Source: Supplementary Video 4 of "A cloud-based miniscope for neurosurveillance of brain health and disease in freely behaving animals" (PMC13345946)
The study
The authors built a small head-mounted microscope, run over the internet, that images neuronal activity, blood flow, blood volume, oxygenation and labelled cells in the mouse brain through a cranial window, for a day or longer.

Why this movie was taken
It demonstrates the fast 'livestream' mode with a single contrast. A mouse under isoflurane anaesthesia received FITC-dextran (250 kDa, a green fluorescent tracer) intravenously via the tail vein. Panel a (left, grey) is the fluorescence movie of the cortical surface; the bar, labelled ΔF, runs from 50 to 150 LSB (camera intensity units), brighter meaning more fluorescence. Panel b (right) is a colour-coded vessel map of tracer arrival time, from 0 ms (dark blue) to 400 ms (red), relative to the earliest arrival; arrival is when a vessel segment reaches 50% of its maximum intensity. Images were taken at about 9 frames per second and resampled to 100 ms steps. The printed clock runs from 0 to 6.7 s. Scale bar 500 µm. The exact mouse is not stated.

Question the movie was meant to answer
When does the tracer reach each vessel in the field, and can arrival times be used to tell types of vessel apart?

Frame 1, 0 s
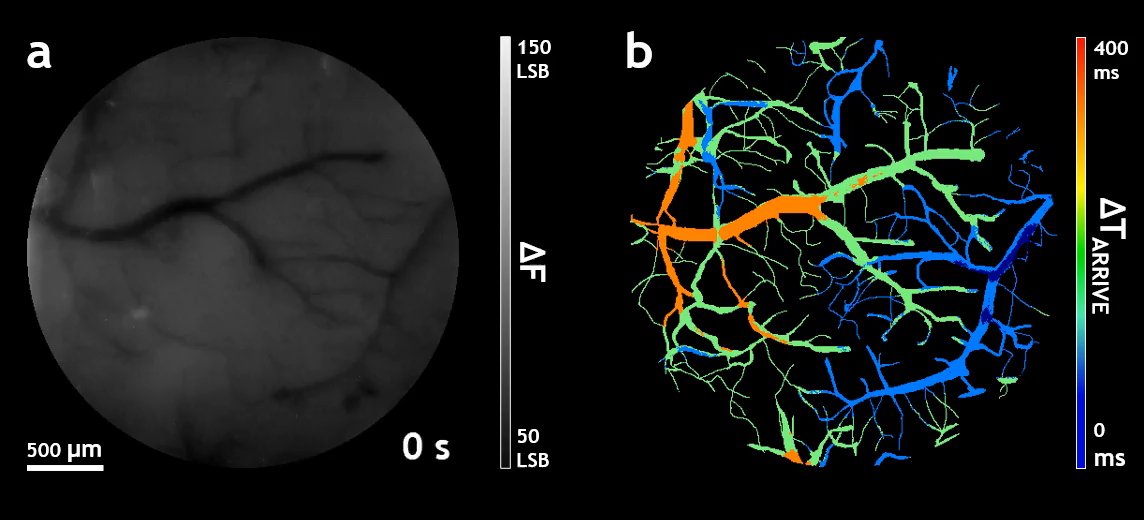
The mouse cortical surface is supplied by pial arteries, whose branches send arterioles down into the tissue. Blood crosses the capillary bed and returns through venules that merge into pial veins. FITC-dextran at 250 kDa is too large to cross an intact blood-brain barrier readily, so on this timescale it should act as a plasma label. From the tail vein it must pass through the right heart, lungs and left heart before entering the cerebral arteries, so its order of arrival should separate supply from drainage.

At 0 s the bolus has not visibly reached the cortex. The large vessels are darker than the parenchyma, most likely because haemoglobin absorbs excitation light and the tissue's weak background emission, while their plasma carries little or no tracer. The few bright patches are therefore probably background fluorescence.

The arrival map already summarises the whole passage, so it predicts what should follow. The vessel along the window edge fills first, suggesting an artery. The thick central trunk fills after its own branches, as expected of a vein collecting converging blood, and its broad, dark appearance fits. Although the scale runs to 400 ms, nearly all mapped segments fall into four steps, at about 0, 100, 200 and 300 ms, so 100 ms sampling resolves the passage only coarsely.

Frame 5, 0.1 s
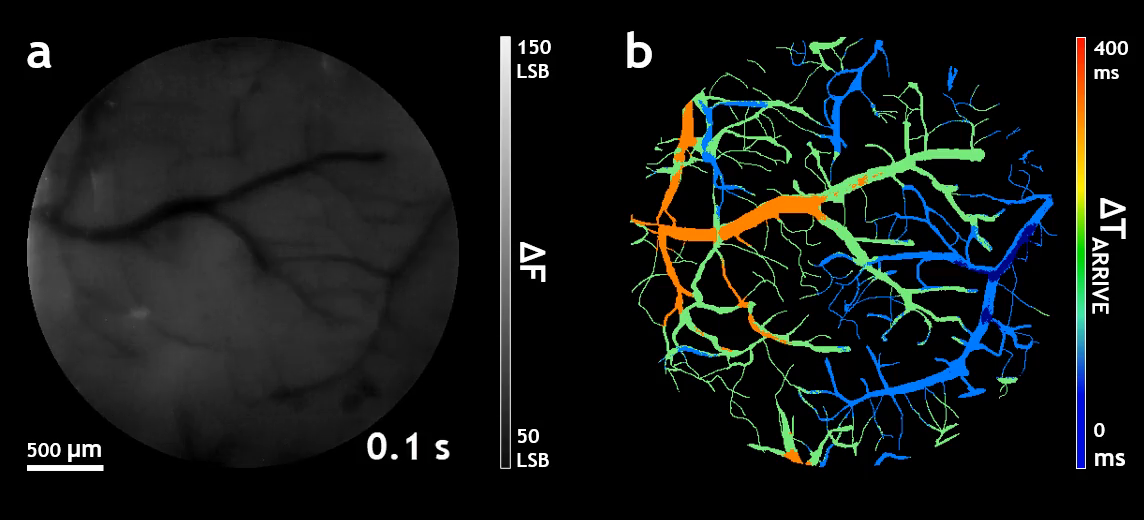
The cortical circulation has not visibly changed, so the bolus is probably still upstream, in the heart, lungs or great arteries. Both the suspected supply artery along the window edge and the central collecting trunk remain darker than the parenchyma. Tracer-laden plasma should brighten the artery and its branches first, and neither does. The whole field dims very slightly, tissue and vessels together, which does not fit tracer entry and is most likely fluctuation in the recording.

Blood is presumably flowing throughout, but unlabelled plasma gives no moving contrast at this scale, so the stillness says nothing about flow speed. The shared darkness also shows why a tracer is needed: absorption by blood reveals where the larger vessels lie, but by itself does not securely tell artery from vein. This interval serves as the pre-arrival baseline against which filling can be judged.

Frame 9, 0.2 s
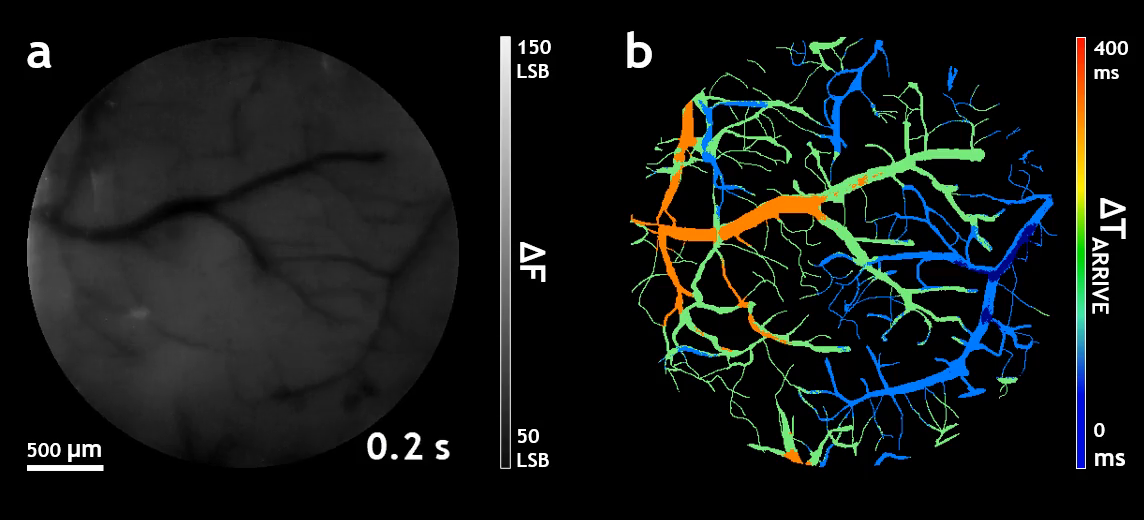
The cortical circulation still shows no sign of the bolus. The suspected supply artery along the window edge, where tracer should appear first, stays as dark against the parenchyma as before, and so do its side branches and the central collecting trunk. Any brightness difference across tissue and vessels is no larger than frame-to-frame flicker, so the tracer is probably still travelling through the heart, lungs or great arteries.

This wait reflects delivery from the tail vein and says little about cortical perfusion. The arrival map avoids that delay by setting zero at the earliest-filling vessel in the field rather than at the movie clock's start, so it measures only the differences in arrival among the cortical vessels.

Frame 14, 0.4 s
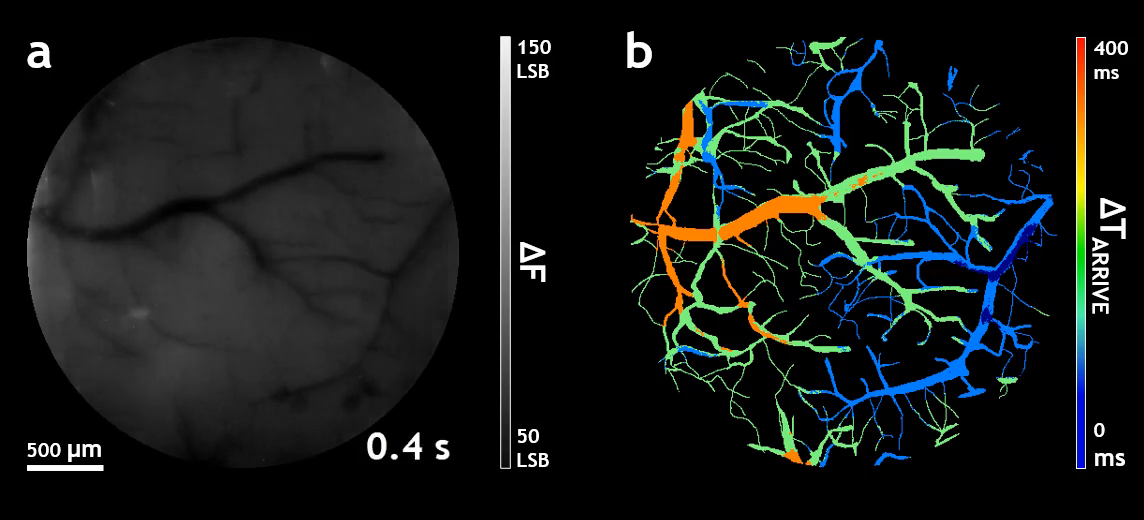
The bolus still has not visibly reached the cortex. The suspected supply artery and its side branches stay darker than the parenchyma, and the small brightness changes reverse from moment to moment, so they do not mark tracer entry. The vessels also show no obvious change in calibre or course, giving a stable baseline.

The unlabelled anatomy offers its own hints. The central collecting trunk is darker than the artery, probably because it is wider and holds a longer light path through haemoglobin. Oxygen content is a less likely cause. Both forms of haemoglobin absorb strongly in the blue-green (PMC11177117), and at the blue wavelengths that usually excite FITC the oxygenated form absorbs at least as strongly, so a fuller oxygen load would not by itself make the artery paler. One of the trunk's large tributaries ends bluntly within the field rather than tapering. If it is a vein, blood probably rises into it there from deeper cortex through an ascending venule, though it could also simply leave the focal plane.

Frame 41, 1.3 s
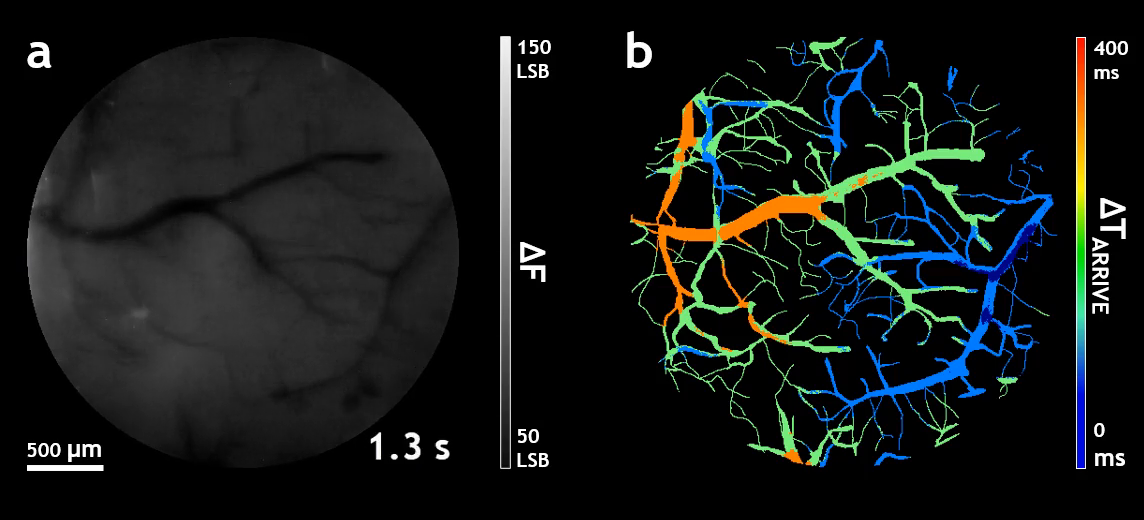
The cortical circulation is still waiting for the bolus. Over these 0.9 s the suspected supply artery, its side branches and the central collecting trunk all stay darker than the parenchyma, with no front spreading from the artery. The artery and its finest branches stand out slightly less at 1.3 s. Early tracer could cancel some of the absorption contrast, but a similar softening came and went at about 0.3 s, and this one coincides with a dimming of the whole field, the opposite of what incoming tracer would do. It is therefore not evidence of arrival.

An anaesthetised mouse's heart typically beats several times a second, so several beats have probably passed, carrying the tracer onward through the heart and lungs. No vessel visibly pulses or changes calibre, although sampling at about 9 frames per second would follow individual beats poorly. Near the artery, its branches interdigitate with the trunk's tributaries, and both look alike without tracer. Filling order should be most informative there.

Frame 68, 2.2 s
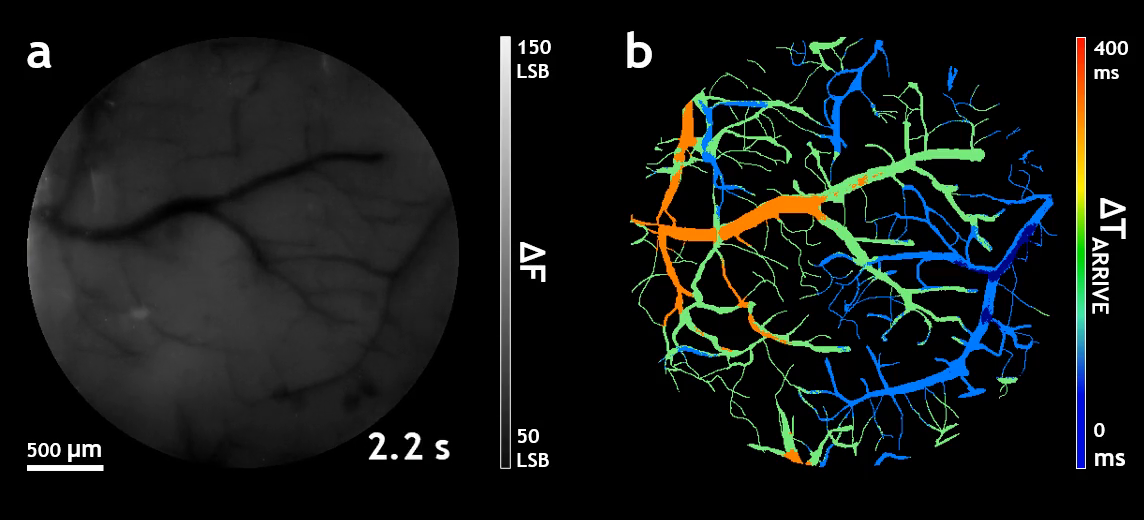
The cortical circulation still shows no tracer arrival after a further 0.9 s. The edge artery and its branches stay darker than the parenchyma and are, if anything, slightly crisper than at 1.3 s. Their earlier softening has therefore reversed, which supports reading it as fluctuation. The parenchyma looks marginally brighter, but its capillaries should not fill visibly before the artery feeding them, so this is not convincing evidence of arrival either. The bolus is probably still upstream, and the vessels show no clear change in calibre.

The arrival map adds that the cortex probably has more than one arterial inlet. Early-filling segments also lie across the field, beyond the central trunk, without a visible surface link to the edge artery. One runs beside a late-filling vessel, as a neighbouring artery and vein might. These segments could be separate pial branches, perhaps from another cerebral artery's territory, though connections outside the window or below focus cannot be excluded.

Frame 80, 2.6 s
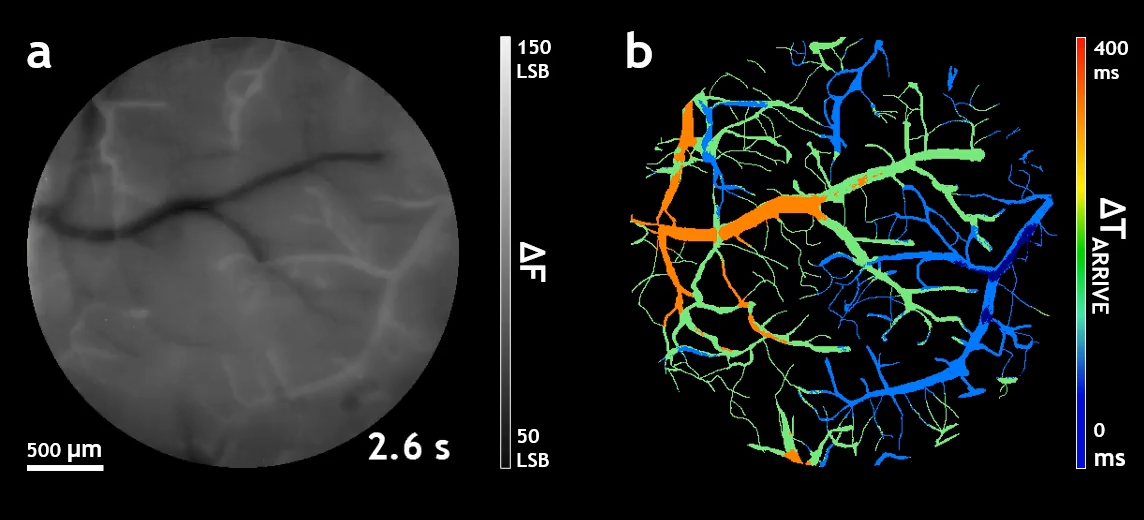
The bolus has reached the cortex, and its arteries are filling while its veins still carry mostly unlabelled blood. At 2.3 s the edge artery lost about half its dark contrast and by 2.4 s nearly all of it, probably because the first FITC-dextran emission offset haemoglobin absorption. Unlike the earlier softening, this persisted: the artery was faintly bright by 2.5 s, and it and its side branches are clearly bright by 2.6 s. The central trunk and its tributaries remain dark, so filling now separates the interdigitating branches that looked alike before.

The early-filling segments across the field brighten at nearly the same time, too soon for blood to have crossed the cortex from the edge artery, which supports separate inlets. One bright arterial branch continues across a dark tributary, as though passing over it.

The parenchyma brightens too. Some tracer may already be in penetrating arterioles and capillaries, but scattered and out-of-focus light from pial arteries probably contributes, so this cannot be read as capillary filling alone.

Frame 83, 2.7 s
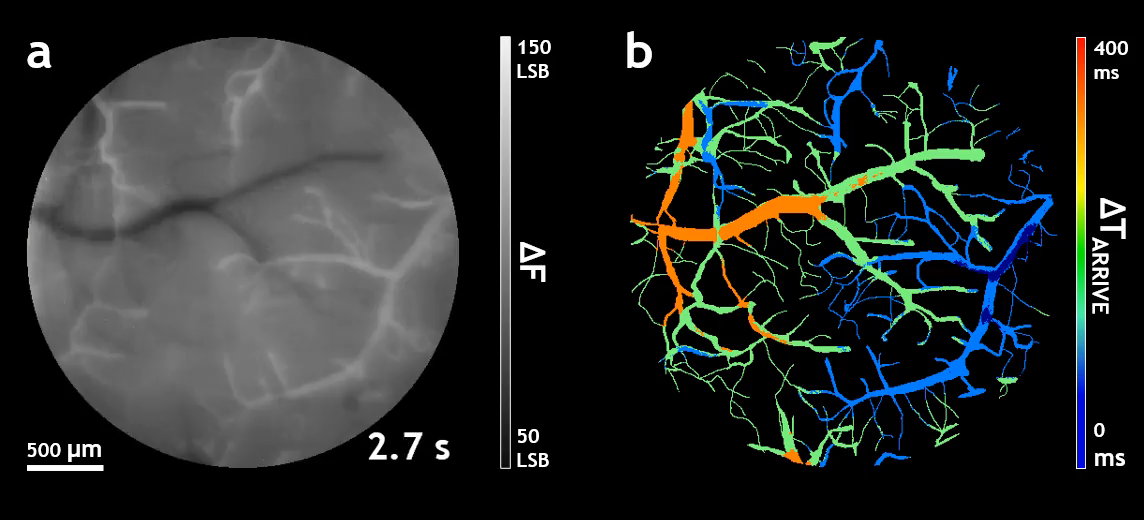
The bolus is now filling the arterial tree out to its fine branches, and the first tracer is probably crossing into the veins. The edge artery's side branches brighten together to their visible tips, several of which end abruptly, as expected where arterioles dive into cortex.

The central trunk stays dark, but its tributaries lose contrast away from the confluence, brightening more than nearby tissue. A vein should fill in this order, receiving labelled blood from its venules before the collecting stem, and the map agrees. If so, the fastest routes through the capillaries take no more than a few hundred milliseconds, since the arteries first changed at about 2.3 s. Scattered light from brightening parenchyma could account for some of this early change. The parenchyma keeps brightening, consistent with growing arteriolar and capillary filling.

The bright arterial branch narrows where it meets the dark tributary but stays clearly brighter than the tributary on either side of the crossing, so it probably runs over the vein, whose blood absorbs its scattered halo.

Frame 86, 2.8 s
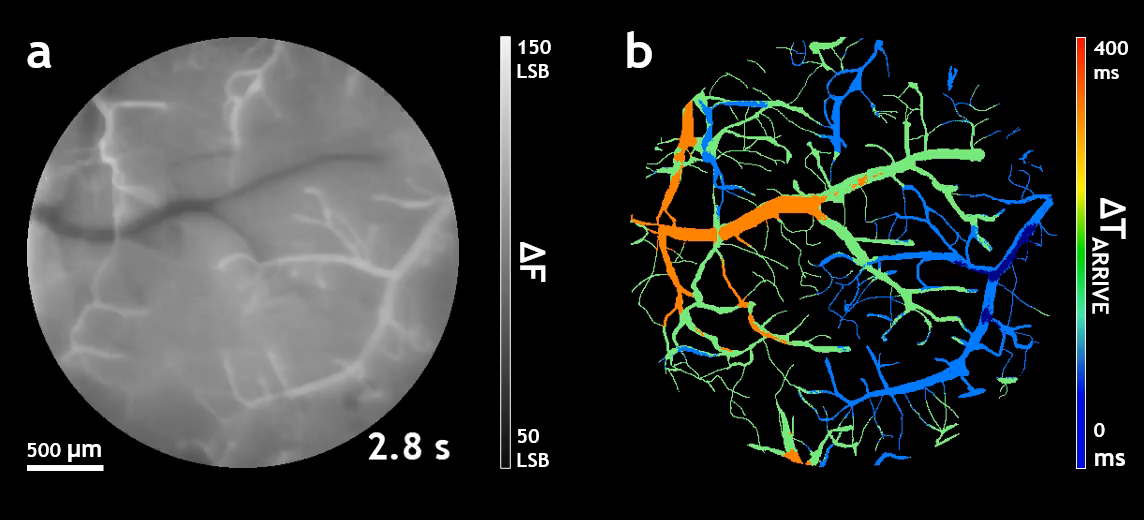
The cortical microcirculation is now taking up tracer broadly while the venous stem lags. The parenchyma brightens strongly across the field, more than earlier flicker, consistent with capillary filling plus scattered arterial light. The central trunk brightens too but stays darker than the surrounding tissue, so this may be mostly light from labelled tissue around it.

An artery from the separate inlet beyond the trunk, faintly visible across it since 2.6 s, is now plain as a thin bright line over the dark trunk, continuing to branches on its far side. The bright line suggests it passes over the vein, as the other arterial branch does at the dark tributary. It looks narrow there, probably because venous blood absorbs its scattered halo.

Beyond the trunk, this artery's continuation shares the arrival-map step of the venous tributaries. A distal artery and an early vein can therefore overlap in arrival time, so telling them apart also needs connectivity and the direction of filling.

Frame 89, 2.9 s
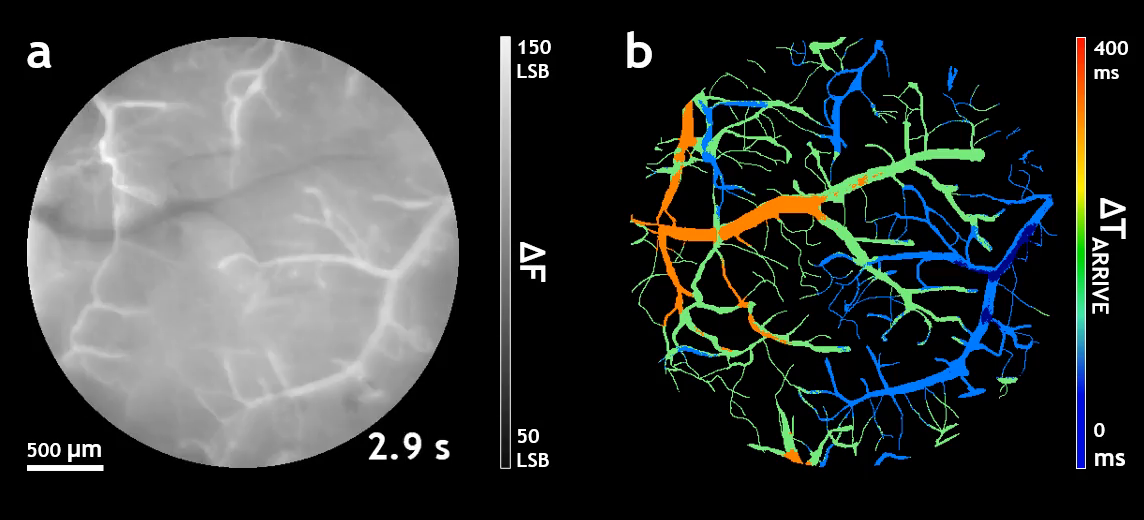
The central vein is now probably receiving labelled blood through its tributaries, while the arteries are still brightening, so inflow has not yet peaked. The trunk remains darker than the parenchyma but gains more brightness than the tissue beside it. Light spilling in from that tissue would not easily outpace its source, so borrowed light no longer explains most of the trunk's brightening. The large tributaries have almost lost their dark contrast, while the stem around and beyond the confluence keeps the most, as expected if tracer drains from upstream into the stem.

Just past the confluence, the side of the stem fed by the upper, blunt-ended tributary gains most, leaving the core and the lower tributary's side darker. Labelled and less-labelled streams are probably running side by side, since flow in pial veins is laminar and mixes slowly. Glare is an unlikely cause, because the brighter tissue lies along the darker side.

A vein can reach half its own maximum, the map's criterion, while still darker than tissue.

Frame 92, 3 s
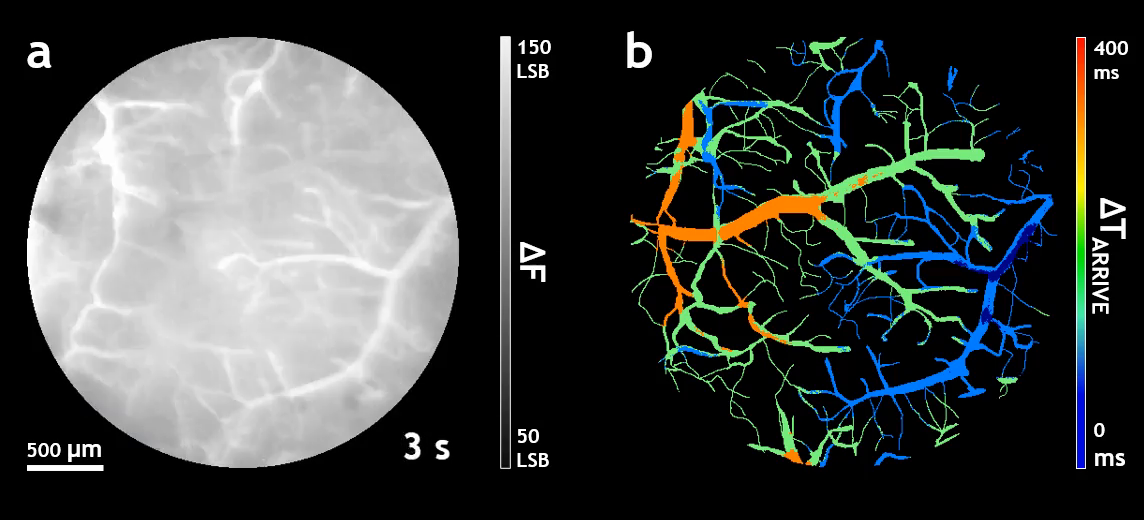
The central vein is now taking in labelled blood along most of its length, and the dark contrast that had marked it since the start is nearly gone. The upper tributary has just become brighter than the tissue beside it, and the stem gains more than its surroundings, supporting venous arrival over borrowed light. Just downstream of the confluence a bright strip runs along the upper tributary's side while the core and the opposite side stay duller, so tracer probably still fills the stem unevenly across its width. The stem's outflow end also keeps a dark patch. A late-filling tributary below the trunk emerges as a diffuse bright band.

Losing contrast means that FITC emission roughly offsets haemoglobin absorption against labelled tissue, not that vein and artery carry equal tracer. The edge artery faded against unlabelled parenchyma about 0.6 s ago, so that interval is not a transit time and need not match the map's half-maximum delays.

Arteries and parenchyma continue to brighten, so inflow has not visibly peaked. The far-side artery's apparent broadening is probably glare near the display ceiling or its filling neighbouring vein, rather than dilation.

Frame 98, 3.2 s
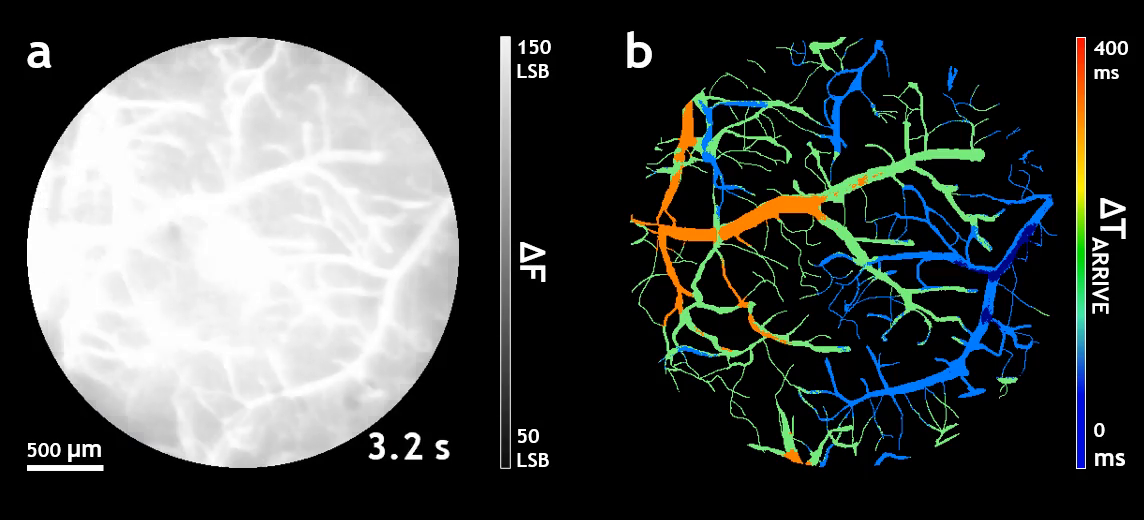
The bolus is now established in the veins. By 3.1 s the central vein's tributaries and most of its stem are brighter than tissue, and by 3.2 s the whole stem is, as labelled blood converges from upstream. At 3.1 s the stem just past the confluence is still streaky, with the tributaries' bright bands remaining partly distinct, which fits slow mixing of laminar streams. A small looping vessel that joins the stem there loses its dark contrast only now, later than the stem itself, so it probably drains a slower route. The late-filling vessel beside the far-side artery brightens as well, so filling of that neighbouring vein now better explains the artery's apparent broadening than dilation does.

A round dark patch persists just below the trunk. It was there before the tracer arrived and lies outside the mapped vessel, so it is probably tissue with less signal rather than unlabelled blood.

With both sides labelled, brightness no longer separates artery from vein; only the preceding order does. Much of the far side is at the display ceiling, so its peak and the extent of capillary filling cannot be judged there.

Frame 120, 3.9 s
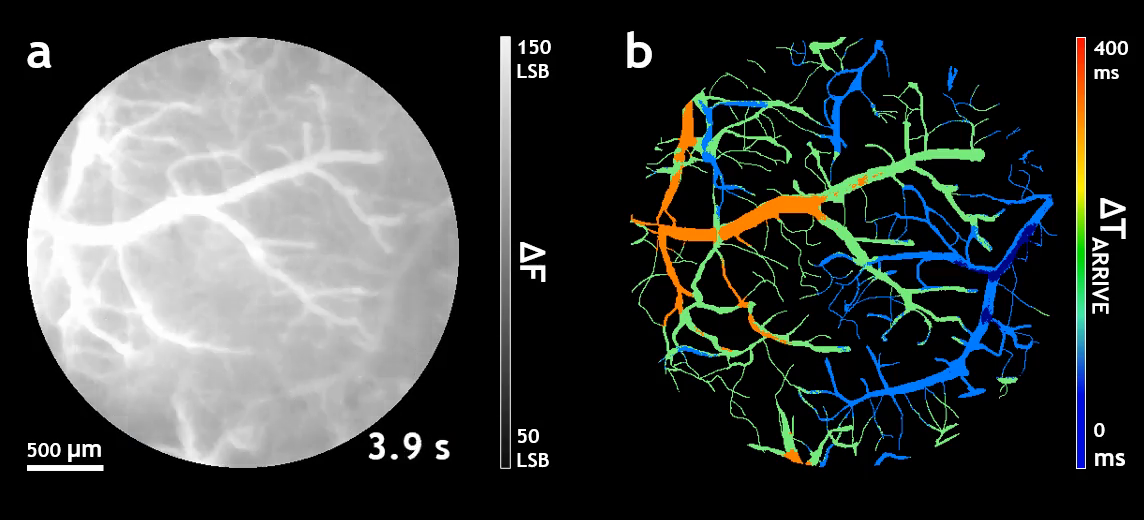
The bolus's trailing edge is now clearing the arteries, leaving the tracer concentrated in the veins. Overall brightness peaks around 3.4-3.5 s; the edge artery and its branches then fade by 3.6 s and nearly match the tissue by 3.9 s, while the central vein and tributaries stand out brightly. Less-labelled blood is probably following the bolus through the supply side, but labelled blood from capillaries and venules is still draining. The artery does not regain its original darkness, so some tracer probably remains in it.

Washout lets brightness separate the two sides again, where simultaneous labelling had not. The blunt-ended tributary stays bright, supporting its venous identity, and the late-filling vessel below the trunk now visibly joins it. The upper early-filling segment fades, as an artery should.

Parenchymal signal falls too, fitting capillary clearance and less scattered light rather than substantial leakage. The veins look narrower because surrounding glare has dropped, not because they have constricted.

